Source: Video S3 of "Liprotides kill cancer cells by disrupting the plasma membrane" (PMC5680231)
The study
The authors prepare liprotides, complexes of the partially unfolded milk protein alpha-lactalbumin with oleic acid, and test how they act on cultured human cancer cells, with attention to the plasma membrane and its repair. Lip80 is the liprotide made by incubating protein and oleic acid for 1 h at 80 °C.

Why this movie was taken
MCF7 human breast adenocarcinoma cells, transfected with a plasmid for free GFP, are given 212 µM lip80 at time 0. Green is GFP, a marker of the cell interior in the cells that express it; expression may differ between cells. Red is Hoechst-33258, a DNA dye in the medium that is essentially unable to cross an intact plasma membrane. Single panel, both colours overlaid. The printed clock runs from 00:00 to 36:00, read as min:s; 145 frames, so about 15 s apart. No scale bar is visible, and it is unsure which of the paper's microscopes was used.

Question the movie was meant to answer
After lip80 is added, do the GFP and Hoechst signals change, and if so when, where and in which cells?

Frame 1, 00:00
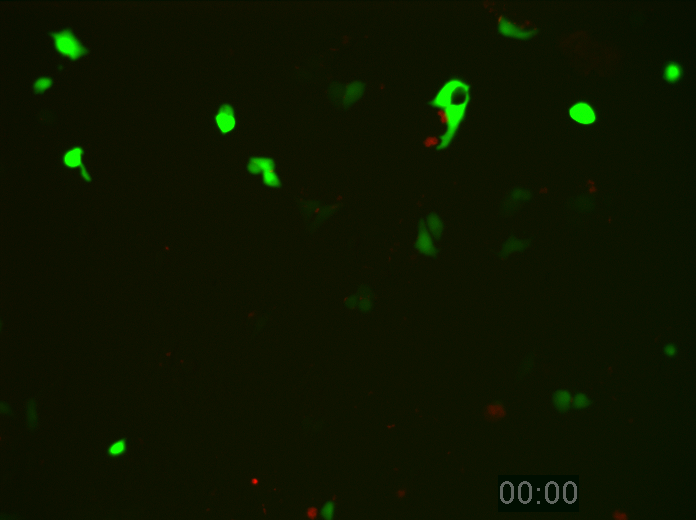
At the moment lip80 is added, the MCF7 cells we can see still have working plasma membranes. Free GFP is a soluble protein of about 27 kDa that spreads through cytosol and nucleus and stays only while the membrane holds it. Hoechst tests the same barrier from outside: it becomes strongly fluorescent on binding DNA, but has to get past the membrane first. The two reporters read leakage in opposite directions and at different sizes, since Hoechst is a small dye that may pass where GFP cannot. The experiment asks whether lip80, which carries the membrane-active lipid oleic acid, opens that barrier, and whether cells reseal it. After laser injury, calcium entry triggers repair and MCF7 cells close the hole in roughly 5-7 seconds (PMC7895973).

Here the transfected cells hold GFP across their whole bodies, some brightly and others barely, as expected from uneven plasmid uptake, and none shows a Hoechst-stained nucleus. One large, spread GFP-filled body wraps around a round space without GFP. Free GFP normally enters the nucleus, and the space is as wide as a small rounded cell, so it is probably an untransfected neighbour, less likely a vacuole. The few Hoechst-positive bodies, including two clumps against that body, lie outside the GFP signal and are probably cells already dead, or their DNA debris, before treatment. Untransfected cells with intact membranes would carry neither signal, so many more cells may be present, unseen until their nuclei take up dye.

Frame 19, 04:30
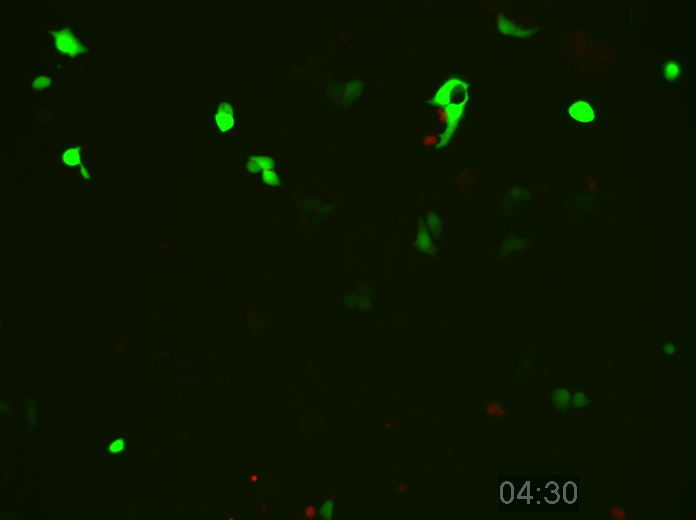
Over the first four and a half minutes, the GFP-expressing cells keep their membrane barrier against anything as large as GFP. Bright and dim cells alike retain their GFP. The barrier against the much smaller Hoechst is also nearly intact, but by 04:30 a very faint ring of dye is just appearing at the nuclear edge in the large, angular bright cell toward the upper left, although that cell is still full of GFP. This may be the start of a leak too small for GFP; other cells are still too near background to judge. Oleic acid may be building up in the membrane, or small wounds may be resealing, but neither reporter can show that here.

In the cluster of three transfected cells, one has rounded up and stands more clearly apart from its neighbours. It still holds GFP, so this is probably a change in cortical tension, adhesion or volume rather than rupture, and cannot be tied to lip80 from one cell.

A faint Hoechst-positive body appears below the large GFP-filled body by 01:30, then shifts before coming to rest. That movement suggests a dead cell or DNA fragment settling from the medium, not an attached untransfected cell losing its barrier.

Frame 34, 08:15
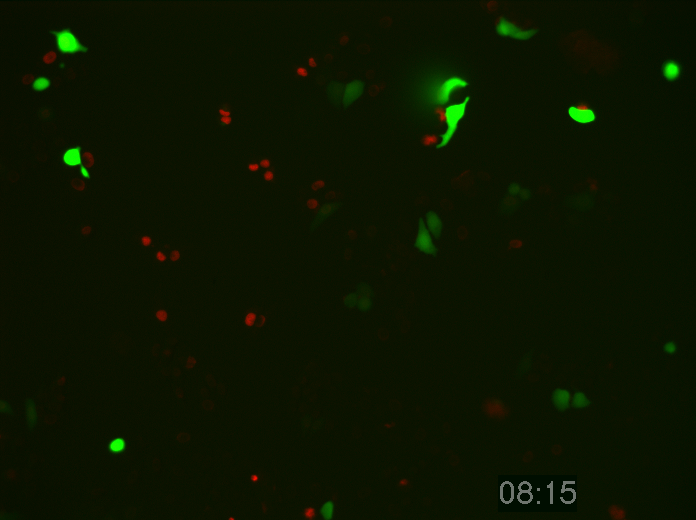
Lip80 now opens the plasma membrane in two steps: a slow leak that admits Hoechst but keeps GFP, then sudden rupture. From about 05:00 faint Hoechst, often as a ring, appears in many nuclei, including those of cells still full of GFP. This could be small membrane defects; in cervical cancer cells, raised calcium can also admit this dye through a potassium-channel-dependent route while propidium stays out (PMC7948979).

Rupture starts at 05:45, when one of two touching bright cells at the right empties while its partner stays full. All three cells of the cluster follow between 06:15 and 06:45, and the bright pair at 06:30. A diffuse GFP cloud surrounds that pair, so the protein is escaping rather than being quenched. Hoechst then rises steeply in the emptied cells, so the opening has widened greatly and is not resealed in time to keep the contents. Two dim GFP cells empty at 07:45 and 08:00, and about a dozen nuclei, several without visible GFP, are strongly stained by 08:15. Many GFP cells remain intact, so sensitivity or local lip80 dose probably differs.

The large GFP-filled body is at least two cells: they draw apart by 07:15, and the upper one is now releasing GFP while the lower stays bright. The round space between them holds two faint Hoechst-stained bodies, so it is probably a neighbour.

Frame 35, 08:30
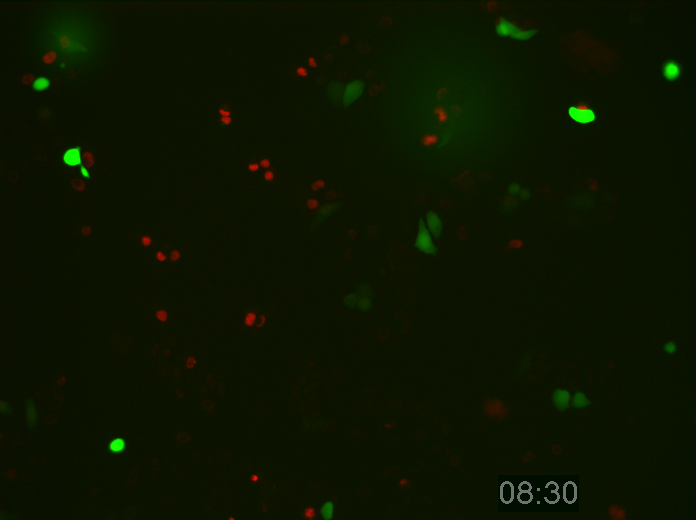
Three brightly expressing cells empty within a single 15-second interval, so once the membrane gives way, it opens wide enough for GFP to pour out. The upper of the two large touching cells finishes the release it had begun. The lower cell, still full at 08:15, loses nearly all its GFP, as does a distant bright cell toward the upper left. Broad GFP halos around both sites show the protein diffusing into the medium. A little GFP lingers in narrow extensions, probably because these drain more slowly or are partly cut off from the breach.

Hoechst marks the nucleus of each emptied cell, but it did not wait for the rupture. The distant cell's nucleus had been taking up dye for about three minutes while its GFP was full, and the upper touching cell already showed a faint nucleus. The small leak therefore comes first and the GFP-sized breach second. The distant cell also pulled in its edges, losing about a quarter of its spread area before it burst. Two separate nuclei, with the staggered release, strengthen the two-cell reading. The touching cells' close timing might reflect contact or shared local exposure, but the distant rupture shows that contact is not required. Other GFP cells, including the nearby pairs, keep their contents, so collapse remains cell-by-cell.

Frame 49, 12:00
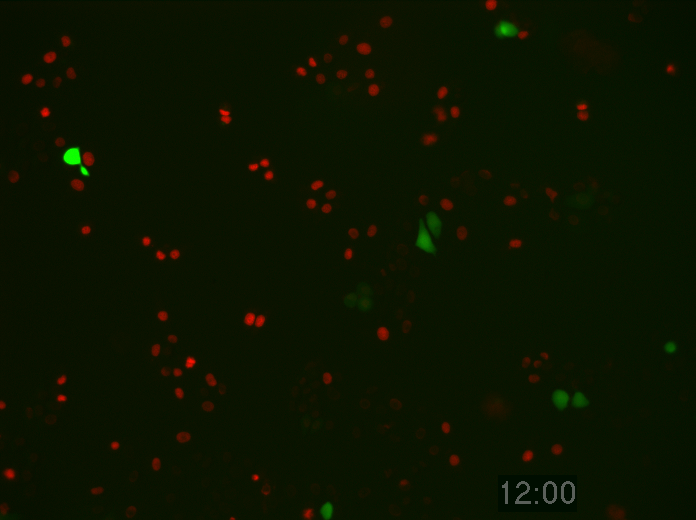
Membrane failure now spreads through most of the visible population, still one cell at a time. Four of the brightest GFP cells empty between about 09:00 and 10:45, each within one or two frames of being full. A faint GFP cloud around the lower left cell at 09:45 again shows escape into the medium. Two dimmer pairs in the upper half drain after 11:30, so GFP level does not set the order.

Far more nuclei take up Hoechst where no GFP was seen, so untransfected cells breach too. Several that were stained only at the rim at 08:30 have filled in, probably as dye moves inward from chromatin at the nuclear envelope. The staining keeps deepening, giving no sign of effective resealing.

One bright cell still holds its GFP against two stained nuclei, as do the central and lower right pairs. Shared surroundings therefore do not force simultaneous rupture; differences in membrane composition, repair capacity or lip80 uptake may explain the delay.

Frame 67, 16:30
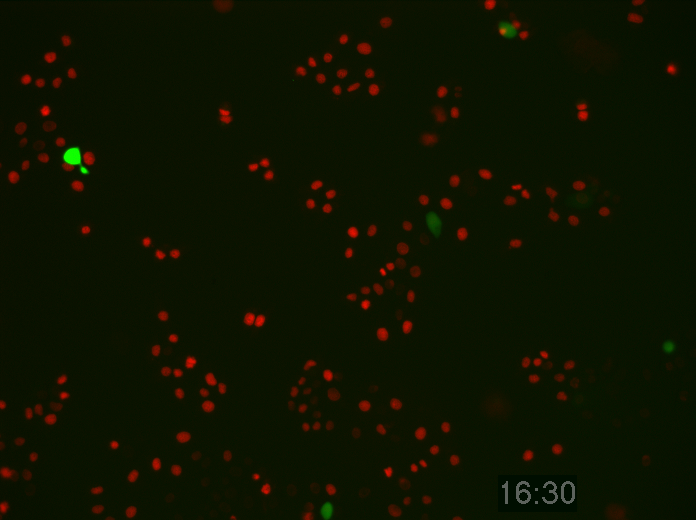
Lip80 keeps breaching cells one by one, and by 16:30 only a handful of clearly GFP-filled cells remain. The dim central cluster drains by about 13:30, and Hoechst-stained nuclei emerge in its place. In the lower right pair, one cell releases GFP around 12:45, while its partner stays full for at least three more minutes and empties only after 15:45. The brighter, tapered cell of the central pair also fails in that last interval, already showing a faint nucleus, while its dimmer neighbour holds. Each membrane therefore seems to reach its own failure point, perhaps set by oleic acid uptake or repair capacity.

Many previously faint untransfected nuclei deepen, and new ones appear, including around the brightest GFP cell, which remains full.

The top GFP cell dims around 13:30, then Hoechst appears within its outline while some GFP persists. Overlapping cells, one ruptured and one intact, probably explain this, though a partial leak is possible.

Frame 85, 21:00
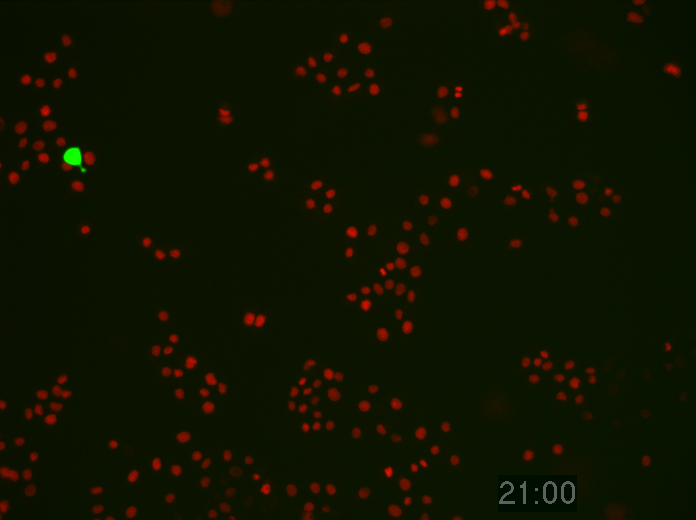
Membrane failure is nearly complete among transfected cells: all but one of the clearly GFP-filled cells have now emptied. The top cell drains at 16:45, the bottom one by about 18:00, along with a dim cell in the right-hand group, the dim central cell at about 18:30 and the right-hand one at about 19:15. These late cells also empty within a few frames, so surviving longer probably means reaching the failure point later, with no lasting protection.

Untransfected cells follow the same course but are not finished. Of 207 tracked nuclei, about 30 are still below half their eventual staining at 21:00. Long-stained nuclei change little, suggesting that Hoechst binding to their DNA is nearing its limit. In the round space once enclosed by the two large GFP cells, two compact parallel bars of DNA now stain strongly. They are probably the separated chromosomes of an untransfected cell in late mitosis, and their spacing does not change, so division seems to have stopped.

The brightest cell still holds GFP while neighbouring nuclei fill with dye. Better repair or lower oleic acid uptake could explain this. Its signal looks saturated, so a modest leak could go unseen, but a large breach like the others' has not occurred. Its small GFP-filled appendage has shrunk by 21:00, perhaps through retraction or local loss.

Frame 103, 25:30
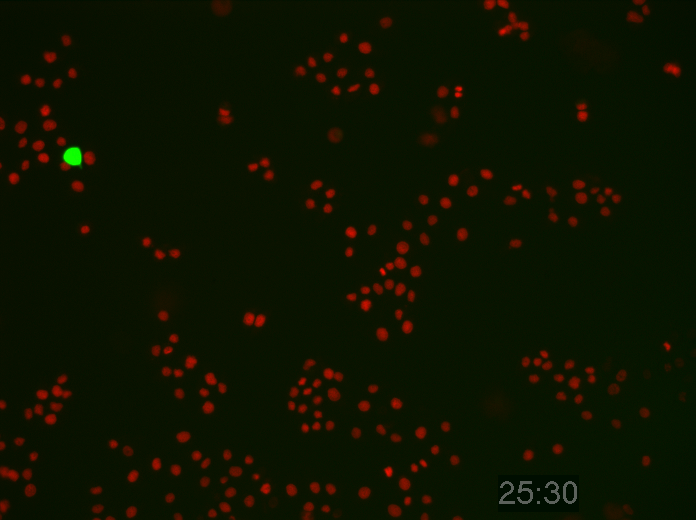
The last untransfected cells are still losing their barrier, while one GFP-filled cell holds out. At the lower right, several barely stained nuclei deepen steadily between about 22:30 and 25:30, and two more deepen in the upper right cluster. Eighteen more of the tracked nuclei pass half their eventual staining in this interval. A few nuclei stained mainly at the rim at 21:00, including one in the central arc and one near the bottom, have now filled in, supporting dye moving inward through chromatin over minutes. Most other nuclei barely change, as expected near Hoechst saturation.

The surviving cell keeps its GFP, with no cloud around it, although its neighbours' nuclei are stained. Its appendage is reduced to a stub by about 22:30. It has shortened gradually since the start without a sudden loss of GFP, so the cell has probably retracted it.

A blurred Hoechst-positive body appearing in a gap between clusters by about 24:00 is probably a detached dead cell drifting toward focus, not a new breach.

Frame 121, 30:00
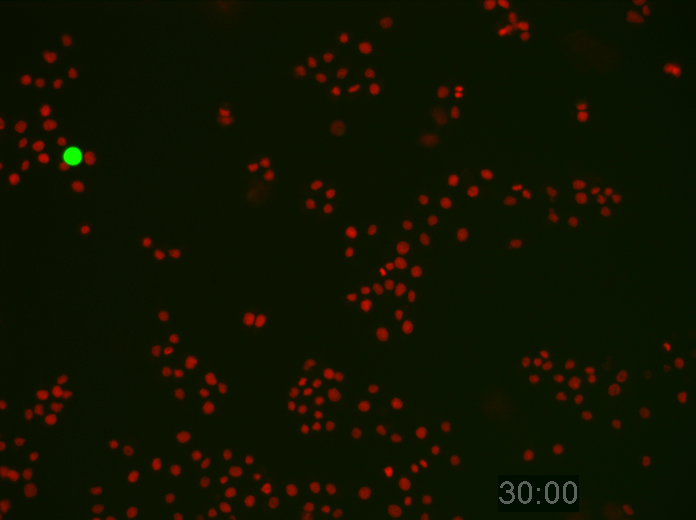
The one remaining GFP-filled cell gives up its spread shape but keeps its barrier. It draws in its last corner and stub and is smoothly round by about 27:45, then stays round and full, with no GFP cloud. Loss of adhesion and a contracting cortex could cause this. So could osmotic swelling, if ions and water pass through leaks too small for GFP, but its outline does not clearly enlarge. A cluster cell also rounded before it emptied early on, so this may be a late stage of damage rather than recovery. No strong Hoechst signal shows through its saturated GFP.

Untransfected stragglers are still breaching: two barely stained nuclei at the far right deepen steadily from about 26:15 to 30:00, while a neighbour stays faint. At least two more near the bottom edge fill over the same interval, and a third there begins to. Elsewhere nuclear staining hardly changes, consistent with a plateau and no sign of recovery.

A blurred Hoechst-positive body drifts across a gap and slows beside a nuclear trio, which fits a floating dead cell.

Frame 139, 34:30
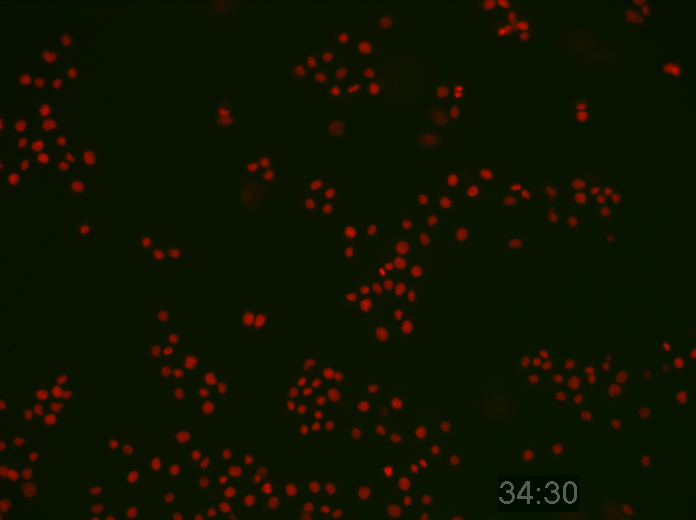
The last clearly GFP-filled cell finally loses its membrane barrier, so its long survival was delay rather than lasting protection. At 30:30 a GFP cloud appears beside its still-bright body, at 30:45 the body is dim, and by 31:30 almost all the GFP has gone. Only a trace of nuclear Hoechst, around a twentieth of the level it later reaches, is detectable before the rupture, so the earlier small leak was slight in this cell. The nucleus then deepens through 34:30; its small, uneven shape may reflect condensation or incomplete staining. Rupture about three minutes after full rounding supports reading that rounding as late damage, though one cell cannot show that rounding caused the failure.

A few untransfected stragglers still breach: a nucleus at the right edge, a small touching pair in the lower right cluster and two near the bottom deepen clearly, and one beside the dense lower central cluster starts to rise near 34:00. A faint body also emerges below the right-hand group, though it appears abruptly and could have drifted in. Most nuclei stay at their plateau, with no sign of recovery.

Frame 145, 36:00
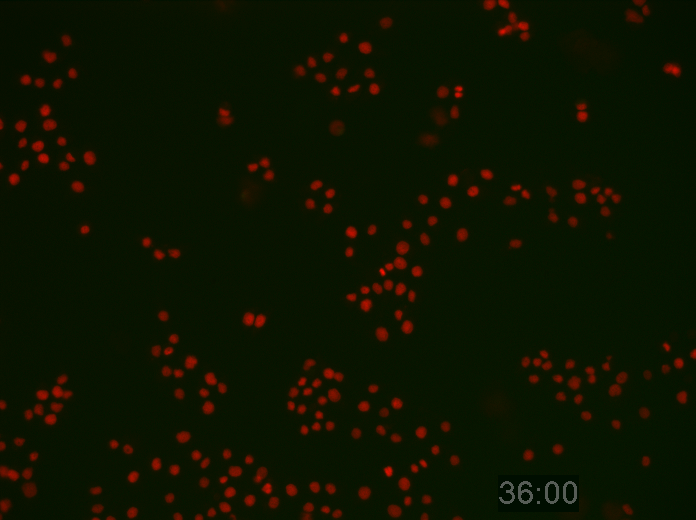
The culture has nearly reached its endpoint: no visible cell still holds clear GFP, and most stained nuclei keep the same Hoechst level. At least three late nuclei are still taking up dye. The one beside the dense lower central cluster more than doubles its staining between 34:30 and 36:00, and two at the far right climb as well. Two nuclei at the right edge remain at about a tenth of the usual level, so a few cells may still have only the slow leak. Blurred Hoechst-positive bodies in the gaps keep shifting, as expected of floating dead cells. The emptied cells' nuclei stay in place, so most remains are still attached after losing their contents.

Over the whole movie, lip80 was followed by a faint Hoechst leak from about five minutes, then cell-by-cell rupture from 05:45, with GFP lost within seconds to a minute or so and nuclear staining rising steeply over minutes. This fits membrane damage accumulating until each cell fails beyond repair. The movie cannot separate the roles of lipid and protein, and shows no untreated control; in model vesicles the related human complex caused leakage while free oleic acid did not (PMC2826418). Failed repair remains an inference, since small resealed wounds could escape both reporters.

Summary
MCF7 cells depend on an intact plasma membrane to keep free GFP in and Hoechst out. For about five minutes after lip80 is added, both barriers essentially hold. The membrane then fails in two steps. From about 05:00 faint Hoechst seeps into many nuclei, including those of cells still full of GFP. From 05:45 individual cells rupture: each loses its GFP within seconds to a minute or so, sometimes as a visible cloud, and its Hoechst then rises steeply over about three minutes. Untransfected cells, unseen at first, show the same faint phase and steep rise. By 16:30 few GFP-filled cells remain, and by 21:00 only one does. That cell rounds up by about 27:45 and empties between 30:30 and 31:30. At 36:00 no clear GFP remains and most nuclei have reached a staining plateau.

Damage from lip80, probably through its oleic acid, seems to build up in each membrane until it fails beyond repair. The movie shows the failure, but neither the lipid's arrival nor the repair itself.

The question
Yes, both signals change. GFP is retained at 00:00 and 04:30, leaves individual cells from 05:45, and has left all clearly expressing cells by 31:30. Hoechst enters faintly before GFP leaves, then strongly at rupture, in cells with and without visible GFP. Half of 207 tracked nuclei pass half their final staining by 15:00 and nine in ten by about 23:00, with stragglers to the end. The frames at 08:30, 16:30, 30:00 and 36:00 show this progression.

The movie answers when, where and in which cells clearly for transfected cells, and well for the rest, though any cell that never takes up dye would be missed. Without an untreated control or a direct repair marker, it cannot by itself prove that lip80 is the cause or that repair fails.

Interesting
1. A dye-sized leak precedes the GFP-sized breach. In 12 measured cells the nucleus already held Hoechst while GFP was full, mostly 5-16% of its later level. In many nuclei the dye lies at the rim until after the steep rise; the study's ANXA6-GFP movie shows the same rim. Small membrane defects or a calcium-triggered dye route known in cervical cancer cells (PMC7948979) could explain the slow phase. I am confident of the order, not of the route. Dyes and dextrans of graded size, with potassium-channel blockers and an untreated control, would separate them.

2. Crowded cells fail later. Nuclei with two or fewer close neighbours reach half their staining at a median of about 9 minutes, those with eight or more at about 16. Position in the field also matters, but less. Lip80 dose per exposed membrane, cell contacts or uneven mixing could cause this. Labelled lip80 under controlled flow, at varied cell density and calcium, would test it.

3. Some cells pull in before they burst. The last GFP-filled cell retracts its appendage and rounds up about three minutes before rupture, a large spread cell loses about a quarter of its area before 08:15, and a cluster cell rounds early, but several compact cells rupture with little change. Ion leaks, cortical contraction or detachment could cause this. Calcium and volume imaging, with myosin inhibition or osmotic protectants, would show whether rounding hastens rupture or merely precedes it.

